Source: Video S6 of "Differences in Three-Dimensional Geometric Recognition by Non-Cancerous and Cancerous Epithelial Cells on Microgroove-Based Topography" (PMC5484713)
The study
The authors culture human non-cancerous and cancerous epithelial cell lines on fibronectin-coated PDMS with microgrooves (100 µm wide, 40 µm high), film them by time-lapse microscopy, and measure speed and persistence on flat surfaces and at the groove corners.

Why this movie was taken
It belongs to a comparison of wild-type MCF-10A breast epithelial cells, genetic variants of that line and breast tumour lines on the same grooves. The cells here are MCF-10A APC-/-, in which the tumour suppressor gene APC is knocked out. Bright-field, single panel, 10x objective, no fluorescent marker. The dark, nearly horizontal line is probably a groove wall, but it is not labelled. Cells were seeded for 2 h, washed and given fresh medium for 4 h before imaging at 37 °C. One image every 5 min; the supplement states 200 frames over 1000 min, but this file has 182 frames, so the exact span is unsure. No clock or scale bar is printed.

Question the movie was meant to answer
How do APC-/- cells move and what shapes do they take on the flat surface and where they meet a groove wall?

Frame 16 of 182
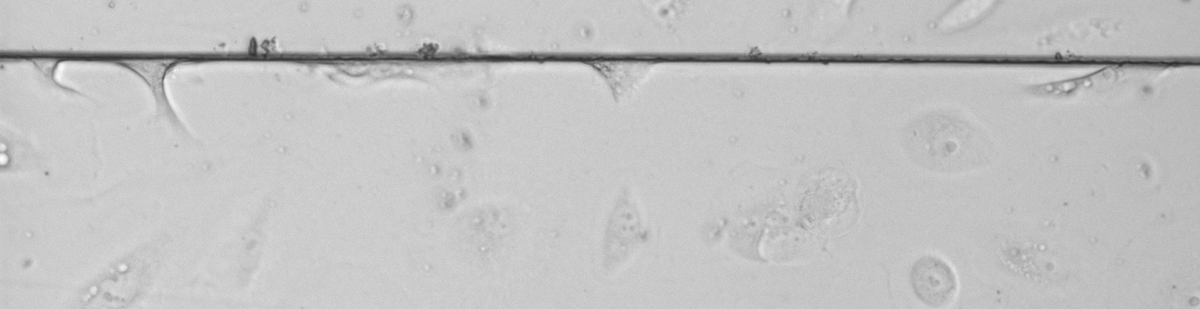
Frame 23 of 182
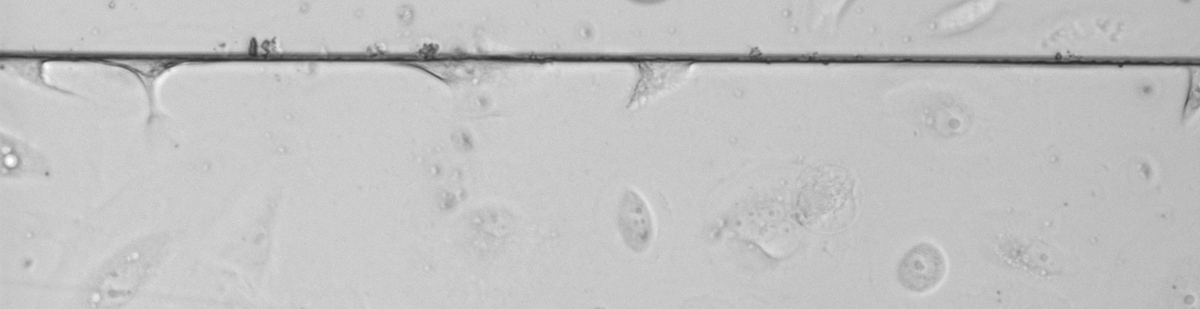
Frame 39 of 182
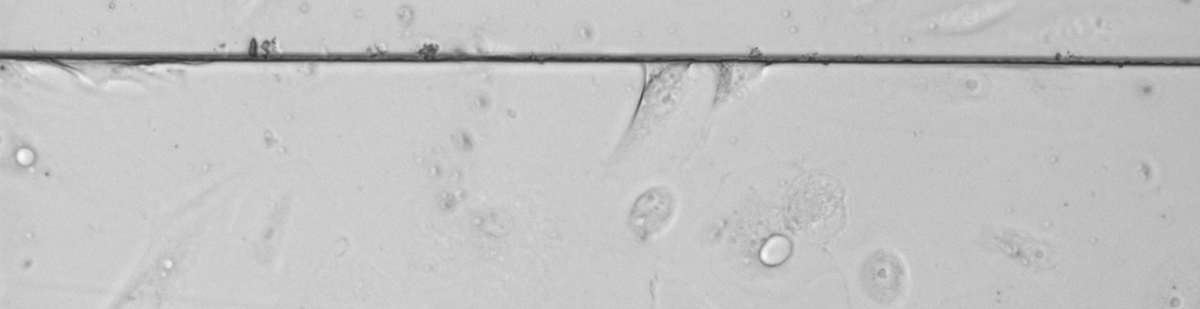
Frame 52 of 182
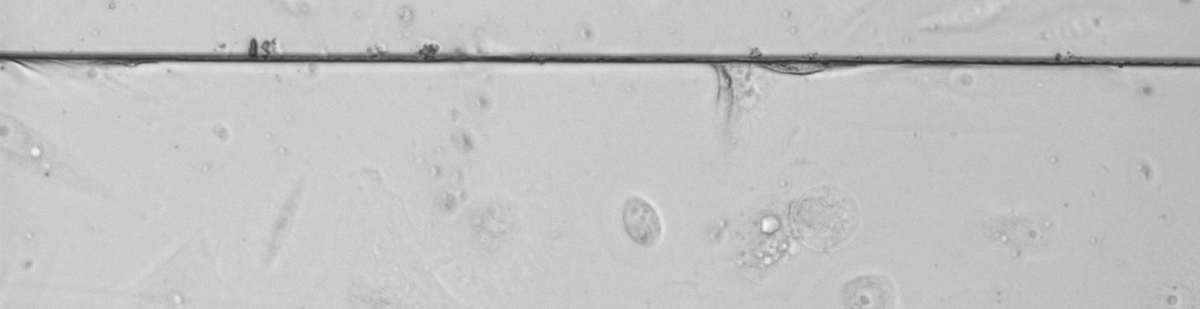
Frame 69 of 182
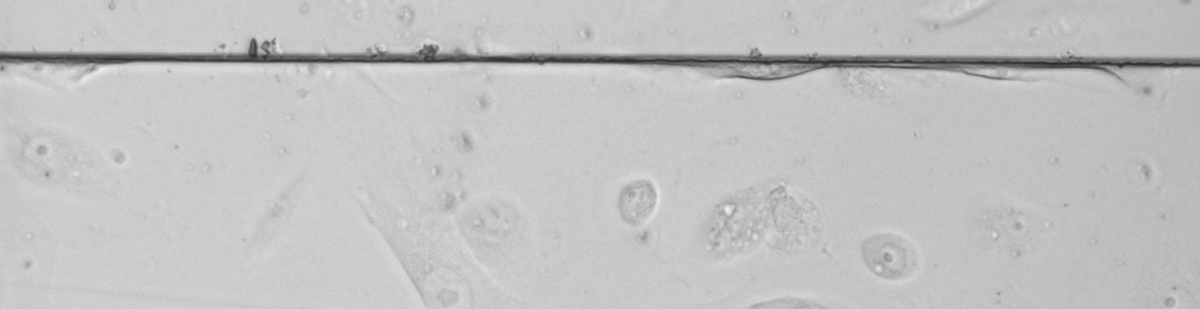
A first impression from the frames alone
Large bright vacuoles appear in several separate cells early in the movie and then shrink or fade. Seen: the pair forms an irregular clear compartment that rounds up, persists and breaks into small ones. A separate edge cell holds a round bright vacuole that turns star-shaped around frame 42, rounds again, and is small by about frame 52. Known: published work links canonical Wnt activation, including loss of APC or Axin, to increased macropinocytosis. Inference: these may be macropinosomes, and their shared early timing could reflect the recent change to fresh medium. The notes treated the pair alone and did not link the cells.

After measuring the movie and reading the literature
A breast cell seems to swallow a fluid bubble
In one of about ten APC-lacking breast cells on the groove floor, a clear bubble forms beside a moving cell fold, stays about 80 minutes and then breaks up and shrinks, which looks like fluid drinking but was not tested, and nothing here ties it to APC loss or fresh medium.

Limits first. No fluid tracer, inhibitor, membrane marker or matched wild-type field exists for this movie, so vacuole identity, APC dependence and medium dependence cannot be tested here.

What is seen. Of about ten cells on the groove floor, two hold a large bright vacuole and a third holds smaller ones. Only the left cell of the touching pair shows a large vacuole being born. Three times a clear compartment forms beside a moving fold; the first two, at frames 7-8 and 16-20, vanish. The third, from frames 23-26, rounds, keeps a flat projected area over frames 28-44 (about 80 minutes), then breaks into several pieces at 45-46, which shrink by frame 70. The edge cell's vacuoles enter with the cell; the main one grows, becomes lobed at 40-43, then shrinks away by about frame 63. The lower cell's vacuoles are present at frame 1 and shrink. So 'appear' is confirmed in one cell and 'shrink or fade' in three. Focus and splicing artefacts are excluded.

What it probably is. For the pair, macropinocytosis is the best reading (about 70%): fold, irregular compartment, rounding, break-up and shrinkage follow the published sequence. Against it, two of three episodes reversed, closure was not resolved at 5-minute intervals, the flat phase is far longer than in macrophages, and none of five other movies showed the sequence. For the edge and lower cells, swollen endosomes fit about as well.

What did not hold. Fresh medium was added 4 h before imaging, so the lasting vacuole formed about 6 h after the change. The early clustering is mostly two cells, smaller vacuoles come later, and the detector missed the pair's vacuole in many frames. APC loss is not isolated: RAS cells vacuolate late in their movie, and the wild-type movie has too few spread cells. My earlier statement that area is conserved at break-up fails at higher thresholds, and the edge cell does not share the flat phase.

Position. The nearest opened papers describe macropinosome resolution in immune cells and Wnt-linked macropinocytosis with APC-mutant colorectal cells. The source paper measures motility and mentions no vacuoles in the text and figures examined. What remains is one clear example of a probably known process, with one long flat phase in one cell. Labelled dextran with and without EIPA, imaged every 30 s or faster, in wild-type and APC-/- cells plated alike, would decide it.

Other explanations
1. Reversible apical fold or bulge open to medium. Fits 2 of 3 episodes (7-8, 16-20) at least as well as cups; fits the rounded 28-44 body poorly. About 12% for the persistent one.
2. Swollen endosomes or lysosomes (stress, osmotic). Against in the pair: irregular birth at a moving fold. For in the edge cell: round vacuole growing before collapse. About 10% for the pair, 50% for the edge and lower cells.
3. Fluid lumen between the two cells of the pair. For: lies near the contact at frame 26. Against: later inside the left cell's outline and breaks up there. About 8%; no membrane marker to decide.
4. Entosis or phagocytosis: no dense body or nucleus in the clear space. Under 3%.
5. Focus, brightness or splice artefact: excluded.
6. Shared cue for the near-coincident deformation (edge 40-43, pair 44-46): n=2 cells, no field-wide change measured; chance preferred.

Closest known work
NEAREST: PMC9630563 (opened, passages), review of macropinosome resolution in immune cells: vacuoles shrink, crenate and fragment. Same sequence; differs in cell type, and it says macropinocytosis in epithelial cells is normally low.
PMC9203271 (opened, passages): macrophage macropinosomes shrink to about 20% of volume between 5 and 15 min. Same end; here one vacuole stays flat for about 80 min first.
PMC10615368 (opened, passages): Wnt activation raises macropinocytosis; APC-mutant SW480 cells take up dextran. Basis of the APC idea; differs in having tracers and inhibitors, and in cell type.
PMC11139033 (not opened; abstract) and PMC9012786, PMC514490 (not opened; abstracts): Wnt-linked and epithelial macropinocytosis.
LEFT AS NEW: only the setting and the long flat phase in one MCF-10A APC-/- cell. A search for APC-deficient MCF-10A vacuoles found nothing relevant (open titles and abstracts only).

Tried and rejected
Area conservation at break-up: withdrawn, threshold-dependent. 'Both cells hold then collapse': withdrawn, the edge vacuole grows. First threshold detector fired on halos. Ring detector missed the pair vacuole in most of 27-44, picked a mitotic cell and halos, and is invalid across movies (235 hits in S2), so other movies rest on visual inspection. Drift registration gave two false 150-px values and was not used. RAS (S7): a vacuolated cell enters around frame 104 and keeps its vacuoles to about 150, so vacuolation is neither APC-specific nor only early. S8: rounded, possibly dying cells with bright vacuoles, a poor match. Medium timing: change was 4 h before imaging, and the lower cell's vacuoles pre-exist.

